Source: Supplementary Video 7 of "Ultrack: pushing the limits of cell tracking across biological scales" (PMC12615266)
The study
The authors developed software that segments and tracks cells in 2D and 3D time-lapse recordings, and test it on several organisms and cell lines, including developing zebrafish embryos.

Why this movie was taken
It presents a two-colour labelling method for checking tracks. Zebrafish embryos carrying Tg(ef1α:H2B-mNeonGreen), which marks all nuclei (green), were injected at the 4–8-cell stage with pMTB-ef1-H2B-mCherry plasmid plus Tol2 mRNA, so that a random subset of nuclei and their daughters is also red. One embryo was filmed by multi-view light-sheet microscopy, both channels, every 90 s, from shield stage (6 h post fertilization) to beyond 24 h; z-step 1.625 µm. The file is an edited presentation with title and text cards. In the closing section, shown fading out, the top two panels are green only and the bottom two appear to be the same views with red added; thin pale lines appear to be cell tracks. A small whole-sample inset has a blue arrow. No legible scale bar or clock; other sections may differ.

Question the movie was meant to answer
How well can individual nuclei be followed over time with the ubiquitous label alone, compared with when the sparse label is also visible?

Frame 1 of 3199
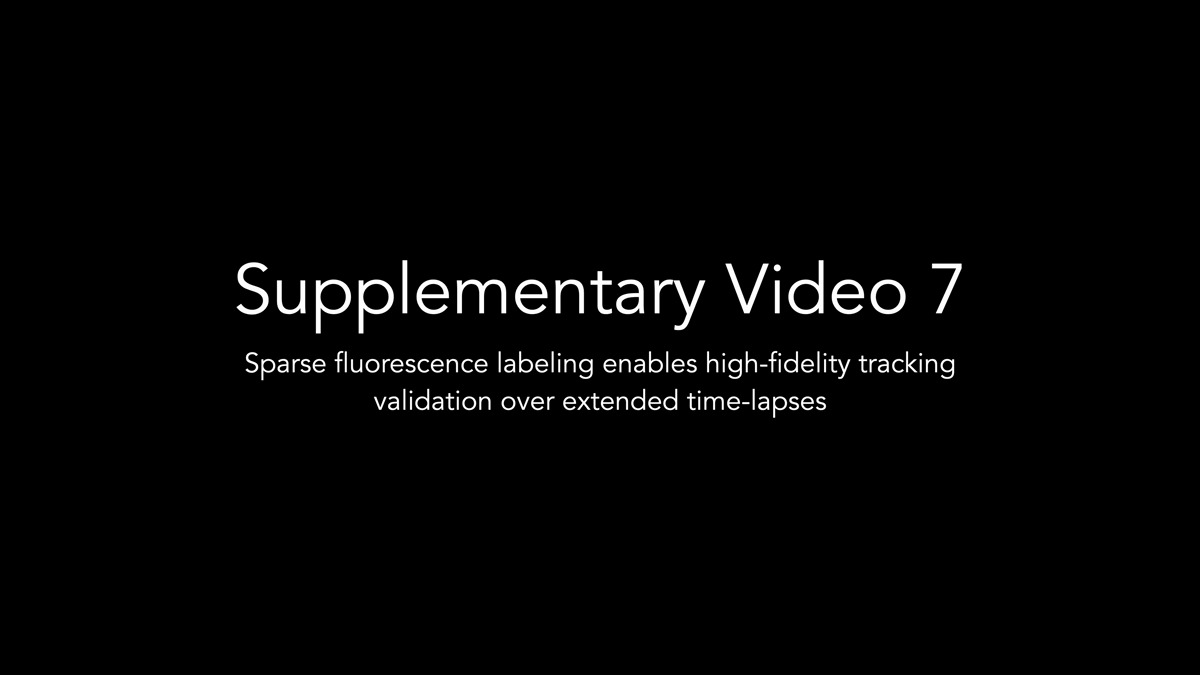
The system is a zebrafish embryo, filmed from shield stage, when gastrulation movements are under way, to beyond 24 h, when a fish at this stage normally has a segmented trunk, a brain and beating heart. In between, cells internalize, converge toward the dorsal midline, intercalate to lengthen the axis, and keep dividing, so neighbours constantly change and nuclei become tightly packed. Every nucleus carries H2B-mNeonGreen, a histone fusion that stays on chromatin through mitosis and so marks both interphase nuclei and condensed chromosomes. Tol2 transposase, made from the injected mRNA, inserts the H2B-mCherry cassette into the genome of some cells; their daughters inherit it, so mCherry-positive nuclei form scattered clones. Because injection came at the 4–8-cell stage and integration is random, the label should be mosaic rather than confined to one tissue.

The experiment asks whether a nucleus followed in the crowd by mNeonGreen alone is really the same cell or its descendant. A sparse mCherry nucleus has few similar neighbours to be confused with, so it offers a largely independent check on identity.

The embryo's state cannot be judged yet: this frame is a title card announcing sparse labelling for track validation, with no cells shown.

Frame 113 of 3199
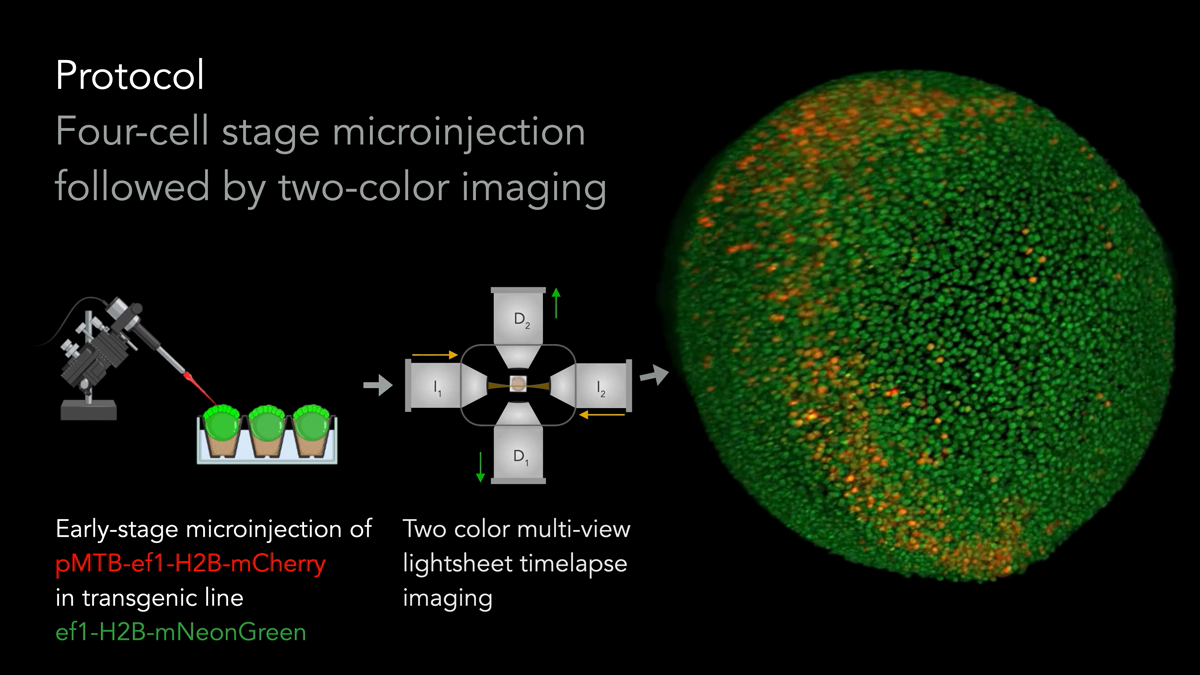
The embryo now appears as a rounded sheet of cells over the yolk, with mNeonGreen nuclei covering nearly the whole visible face. This fits gastrulation, though the exact stage and viewing axis cannot be read from this view. The nuclei are evenly spaced with dark gaps across the middle, where the cell layer is probably thinner, and look more crowded elsewhere.

The mCherry nuclei are a minority, but they are less scattered than I suggested earlier: most lie in a broad curved band along one side, with isolated ones beyond it. Plasmid injected into one early blastomere reaches mainly that cell's descendants, which in zebrafish mix only partly before gastrulation. Convergence toward the axis could also have gathered them, but no movement here tests that. Varying mCherry brightness probably reflects differences in inherited plasmid or integrated copies. Within the band, labelled nuclei often neighbour one another, so the identity check is weaker there than for the isolated nuclei.

The embryo shows no clear developmental change as it fades in.

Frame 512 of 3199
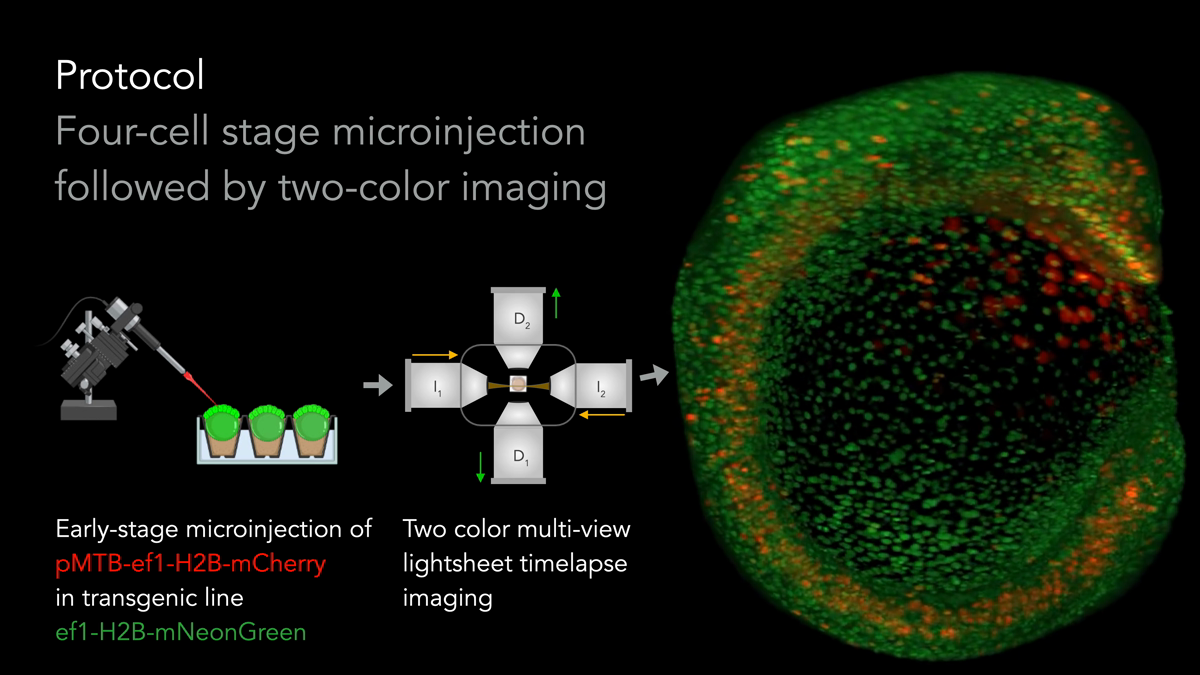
The embryo is converging and extending: cells leave the flank, pack into a narrowing dorsal axis and lengthen it around the yolk. The mNeonGreen sheet over the flank thins to widely spaced nuclei, most sharply around the middle of the interval, while the rim becomes a dense arc with a thick, bulging end, probably the head, and a tapering one, probably the tailbud. The mCherry band narrows and follows this arc, so convergence probably helped gather it, although a turning embryo could contribute. This looks like late gastrulation passing into early segmentation; no somite boundaries are resolved.

The nuclei left over the yolk probably belong mostly to thin covering epithelium. Beside the presumed head, an mCherry group with little mNeonGreen spreads into large, separated nuclei. These could be hatching gland precursors or yolk syncytial nuclei; the view cannot decide. Crowding in the axis now makes mNeonGreen-only tracking hardest there, while sparse yolk-surface nuclei should be easier.

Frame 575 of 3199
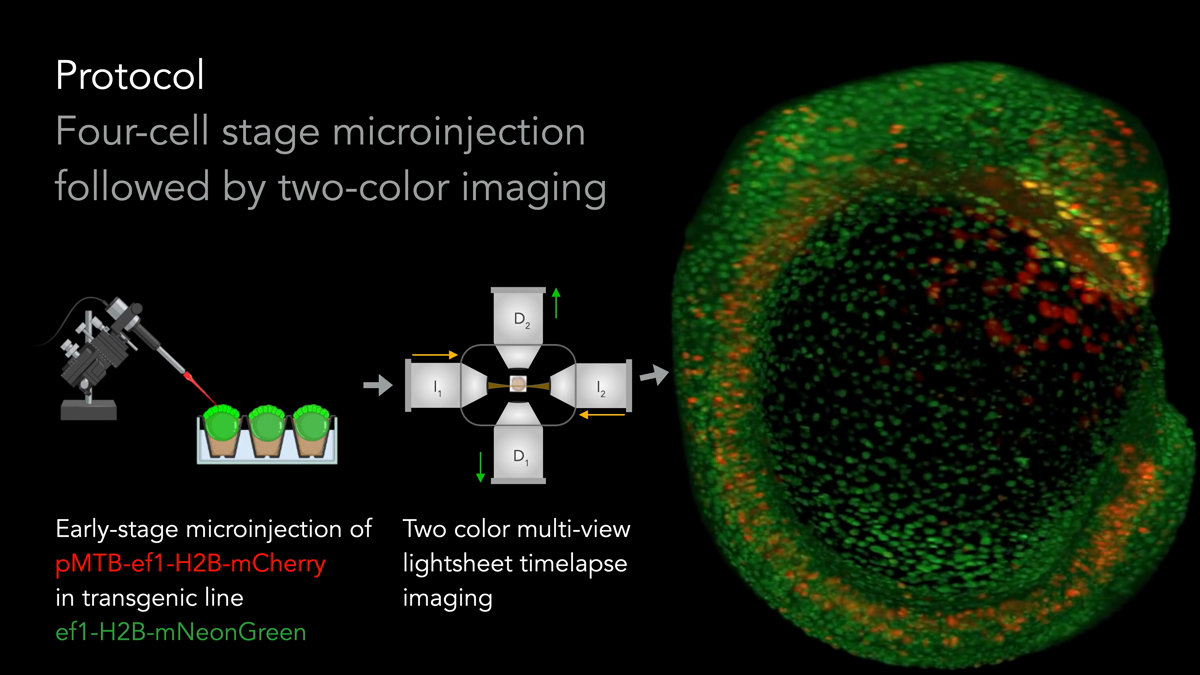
The embryo is now refining a body plan already laid out: the axis compacts and the head gains depth, with no wholesale rearrangement. The presumed head rises slightly higher over the yolk, and the presumptive tailbud bulges a little further outward. Continued intercalation, cell addition at the tail and thickening of the neural tissue probably drive this, though slight drift or rotation could contribute. The inner margin of the axis sharpens while nuclei over the yolk stay widely spaced, consistent with flank cells having largely joined the axis and left a thin covering.

Under the head, nuclei carrying both labels resolve into a distinct oblique row as a dim gap opens between them and the yolk. They probably line the fold where head meets yolk; their tissue is uncertain. The large mCherry nuclei nearby stay clustered, shifting little and showing no clear division. That slightly favours yolk syncytial nuclei, which normally stop dividing before gastrulation, but hatching gland remains possible.

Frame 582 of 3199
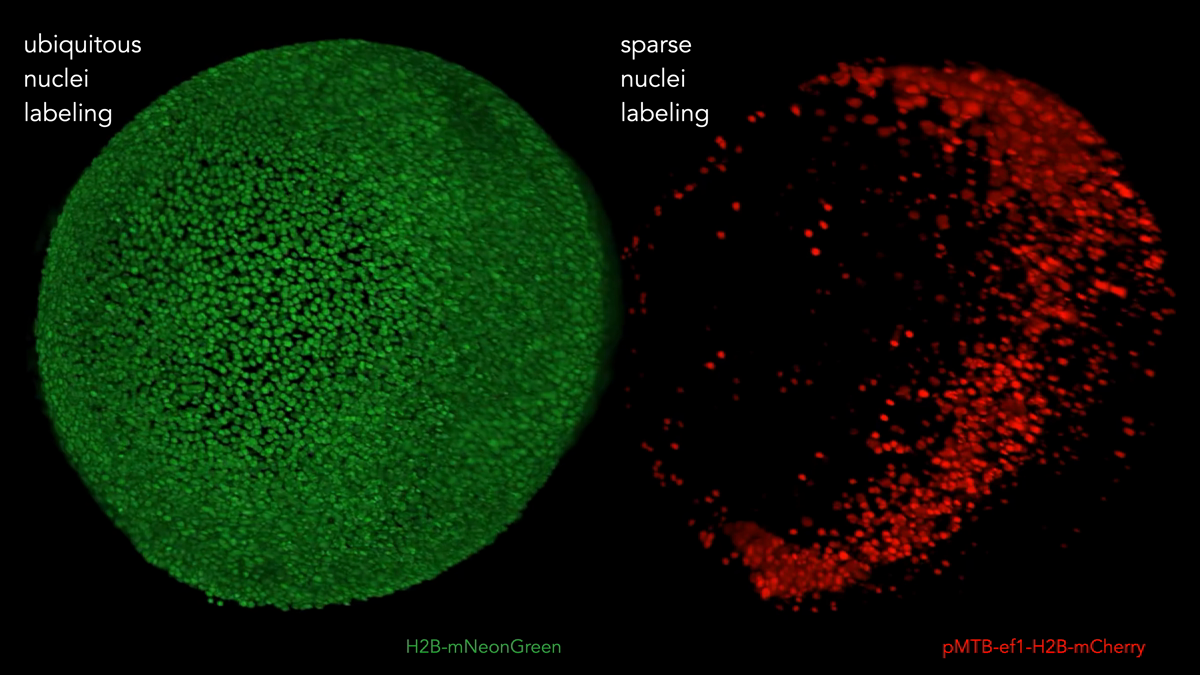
The embryo has not reversed: the film has cut back to an early, gastrula-like state, now with each label shown alone. The same pattern of mCherry clusters and single flank nuclei reappears as a mirror image of the opening view, so this is the same face flipped for display, not the opposite side, and left and right cannot be read from it. Cells still cover the yolk almost completely, before convergence strips the flank. mNeonGreen nuclei are rounder and resolved by dark gaps across the middle, where the layer is probably thin, but crowd into near-continuous sheets elsewhere, probably because several cell layers overlap.

Without the ubiquitous label, mCherry nuclei form a broad, loose band with dense patches at both ends and a few singles across the flank. The band therefore precedes the tight axis, favouring clonal inheritance from few injected blastomeres, with convergence later narrowing it.

Large mCherry nuclei already sit in the hazy patch near the presumed future head end. If these become the later cluster, their early size slightly favours yolk syncytial nuclei, but continuity is not shown, and the haze may be deep, unfocused signal.

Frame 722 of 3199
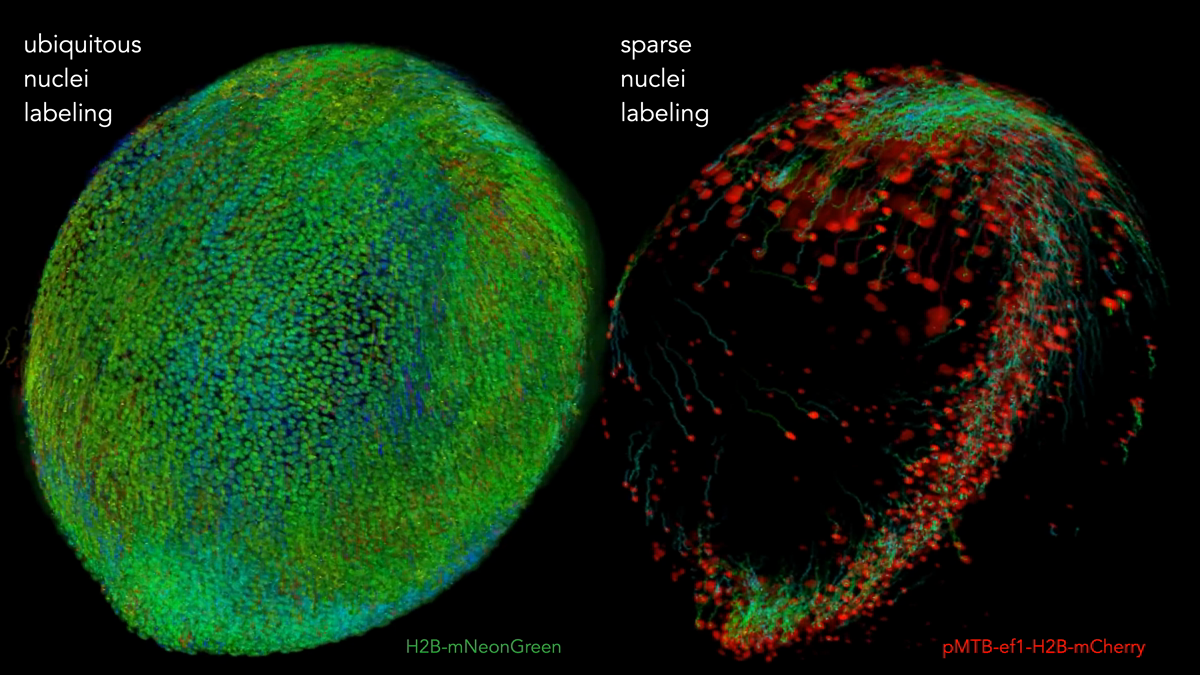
The embryo is converging: flank cells are being drawn into the dorsal axis, so the loose mCherry band narrows steadily into a compact cord before tracks are overlaid. Tracks trailing from the outer side into the cord, and from the opposite flank toward it, run in roughly opposing directions. Whole-embryo turning alone would not do that, so this strengthens the case for convergence, although turning may still contribute. The outline lengthens as a blunt bulge grows at the presumed tail end, consistent with extension, while the sparse mNeonGreen zone shifts beside the axis.

The large mCherry nuclei do not simply sit still, as the later-stage clip suggested: they fan out from the presumed head margin over the yolk, their tracks trailing headward. Migration fits hatching gland precursors, but yolk syncytial nuclei also move, and the largest, irregular ones favour syncytium; both may be present.

Individual mCherry paths stand out on the flank, whereas mNeonGreen tracks merge, and the crowded mCherry cord also remains hard to follow by eye.

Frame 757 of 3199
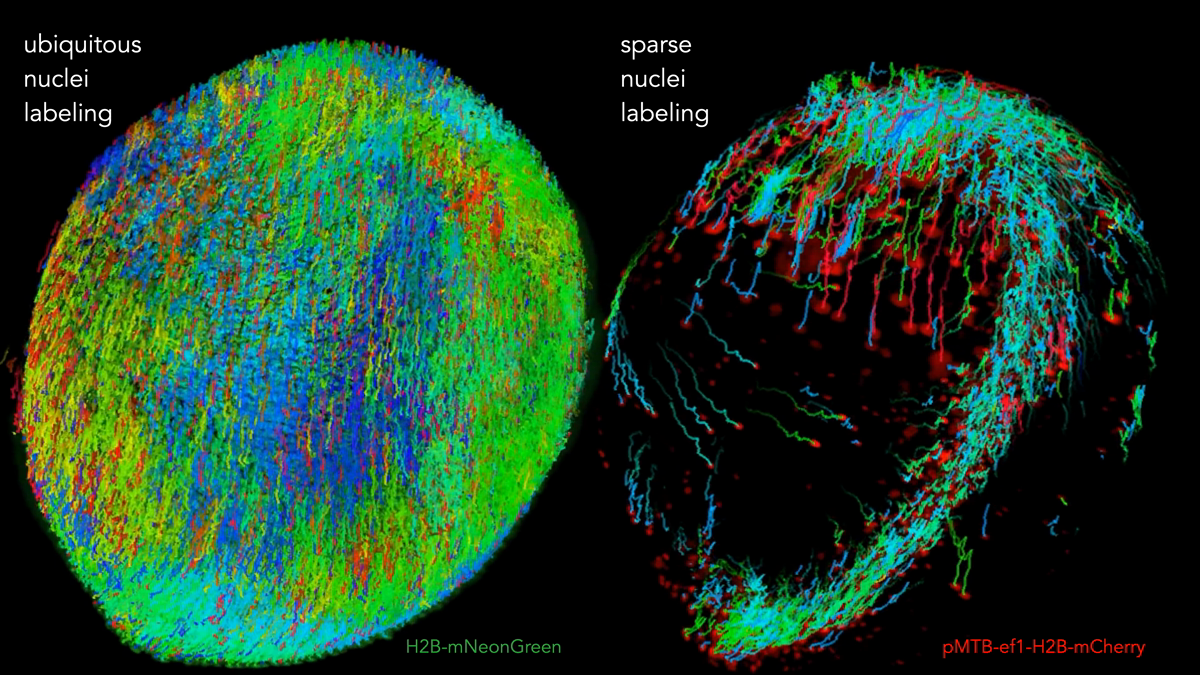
The embryo keeps converging and extending while its tracks brighten. mCherry nuclei over the yolk go on advancing away from the presumed head margin, at a somewhat lower speed late in the interval, while the sparse flank nuclei continue toward the axis at nearly their earlier pace. The slower yolk-surface motion could be a real easing of the flow beneath the head or uneven playback. Fading nuclei reflect the overlay, not falling H2B expression.

The yolk-surface paths diverge only moderately, those at the far edge running obliquely and those nearer the axis more directly away from the head, with close neighbours nearly parallel. Neighbours probably move collectively or are carried by a shared underlying flow that spreads as it leaves the head. Hatching gland precursors or yolk syncytial nuclei could both do this, and turning of the embryo could contribute. Crossing flank paths still argue that turning is not the whole explanation.

mNeonGreen tracks show broadly coherent streaming between neighbours, but such coherence can hide identity swaps. Isolated mCherry nuclei at the ends of separate paths are easier to check; in the cord, even sparse tracks overlap.

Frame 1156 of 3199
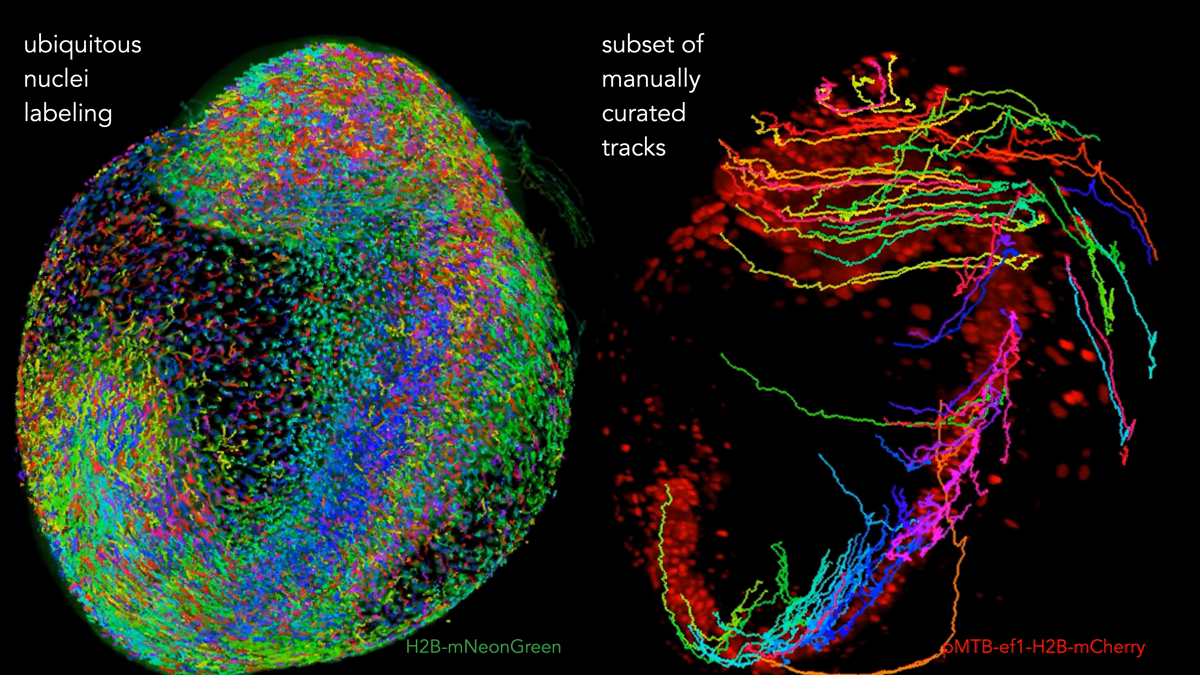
The embryo shifts from large-scale convergence to slower, local shaping of head and trunk while its tail keeps extending. mNeonGreen tracks first run almost parallel over the whole face, fitting epiboly or turning of the embryo. They then swing crosswise on the flank, pointing into the dorsal axis, and later shorten to irregular stubs. If each trail spans a fixed time, cells are now moving less far, as expected once most have joined the axis. The flank thins over the yolk while the head thickens and rises and the presumed tail end becomes a dense mass, probably through intercalation, proliferation and neural morphogenesis.

Among the mCherry cells, curated tracks replace the full set midway. Most then barely lengthen, but the path in the tail keeps growing around the yolk together with the labelled cells at its tip, so axis extension continues there after the flank routes are complete. Long paths join flank to axis, supporting convergence and extension; others span the head. Their persistence shows displacement history that the short mNeonGreen trails do not, but not by itself that mNeonGreen-only tracking succeeded.

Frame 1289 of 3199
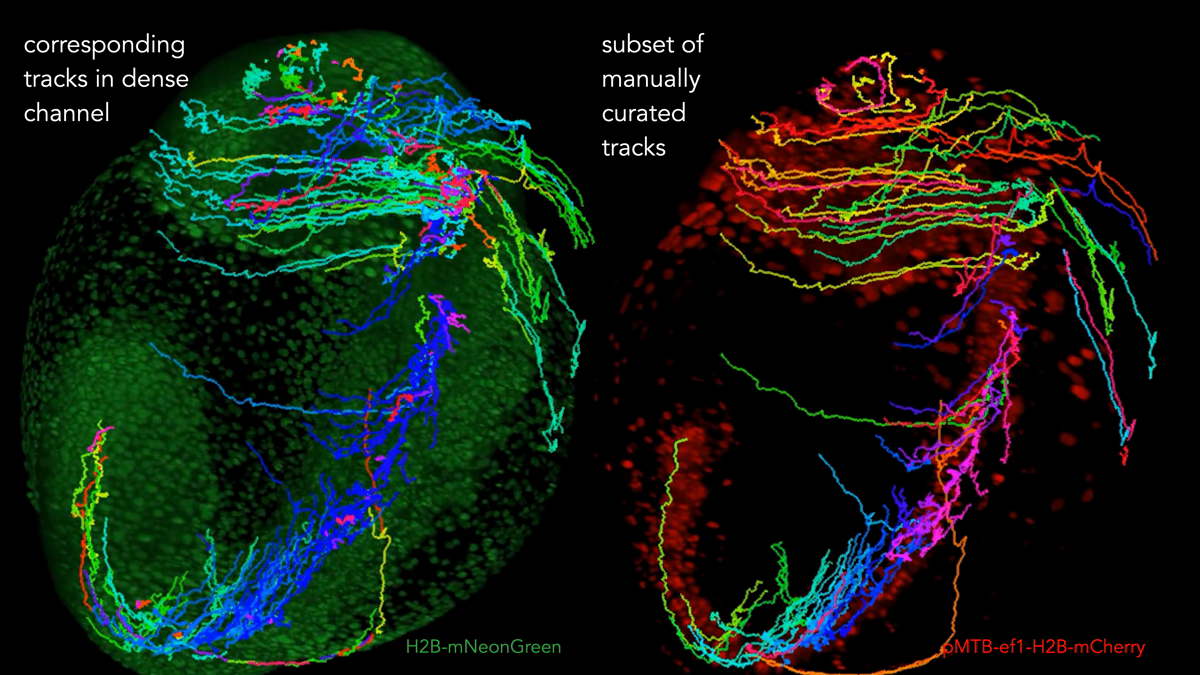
The embryo continues lengthening at its tail while the trunk and head change little. The tail mass pushes further around the yolk, and both its mCherry cells and the tip of their curated track advance with it. Continued intercalation and progenitor supply from the tailbud probably drive this. Most head paths barely lengthen, but those at its crown lengthen and curl, fitting local morphogenesis.

With only the corresponding mNeonGreen tracks kept, the same routes reappear: flank into axis, around the tail, along the head. A lone flank path is reproduced closely, so this cell's route could be recovered among ubiquitously labelled neighbours. One path skirting the yolk looks broken into several pieces, and short fragments dot head and cord; if colours mark identity, these may be broken tracks, though divisions could also start new ones. In the cord, matching routes cannot exclude swaps between neighbours moving together.

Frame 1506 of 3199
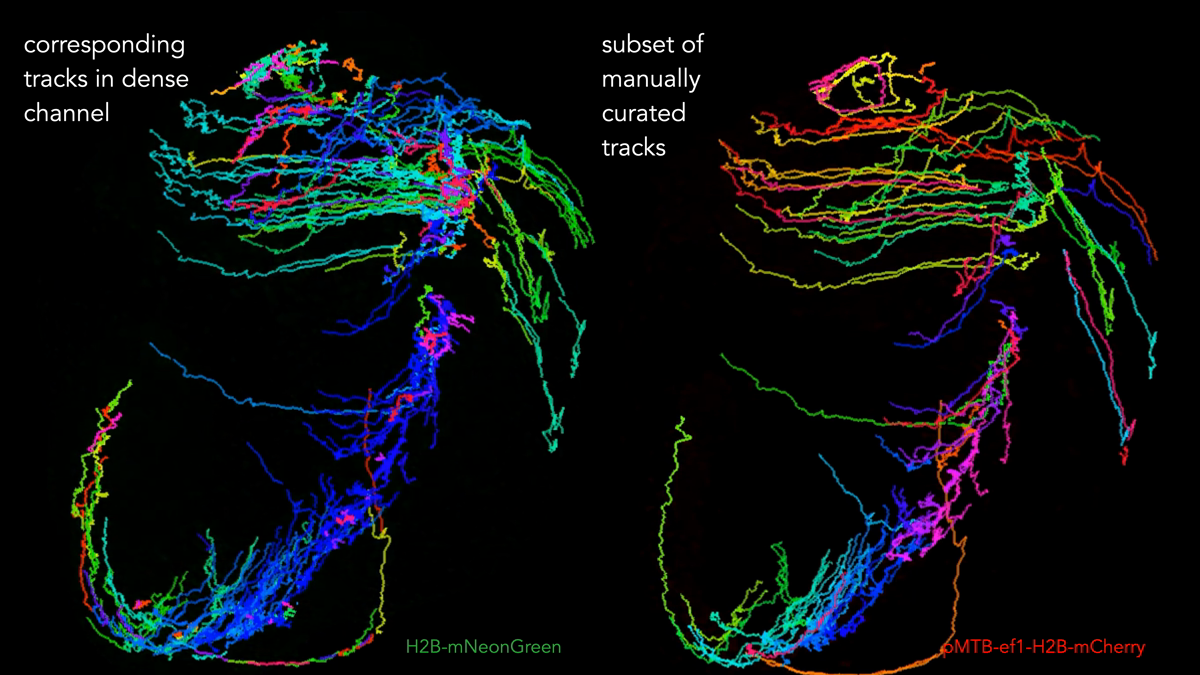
The embryo keeps extending its tail around the yolk while cells shift locally in the head and in the axis just behind it. The paired tail tracks lengthen steadily, as expected if the tailbud is still supplying cells and the new tissue is intercalating. Looped paths at the head crown grow and curl, and a knot at the rear of the head lengthens, probably reflecting neural folding, eye or brain shaping, though slight drift could add to it. Flank-to-axis paths do not lengthen, so those routes record convergence already finished. Nuclei of both labels dim together everywhere, which is a presentation fade, not loss of histone or cell death.

The tail paths, nearly level before, now differ: the mNeonGreen track runs further and bends inward beyond the curated mCherry tip. This could be a swap to a faster neighbour in crowded tail tissue, a daughter cell, or an earlier-ending curated track. With nuclei hidden, the frames cannot decide. Extra mNeonGreen paths in the head carry the same ambiguity.

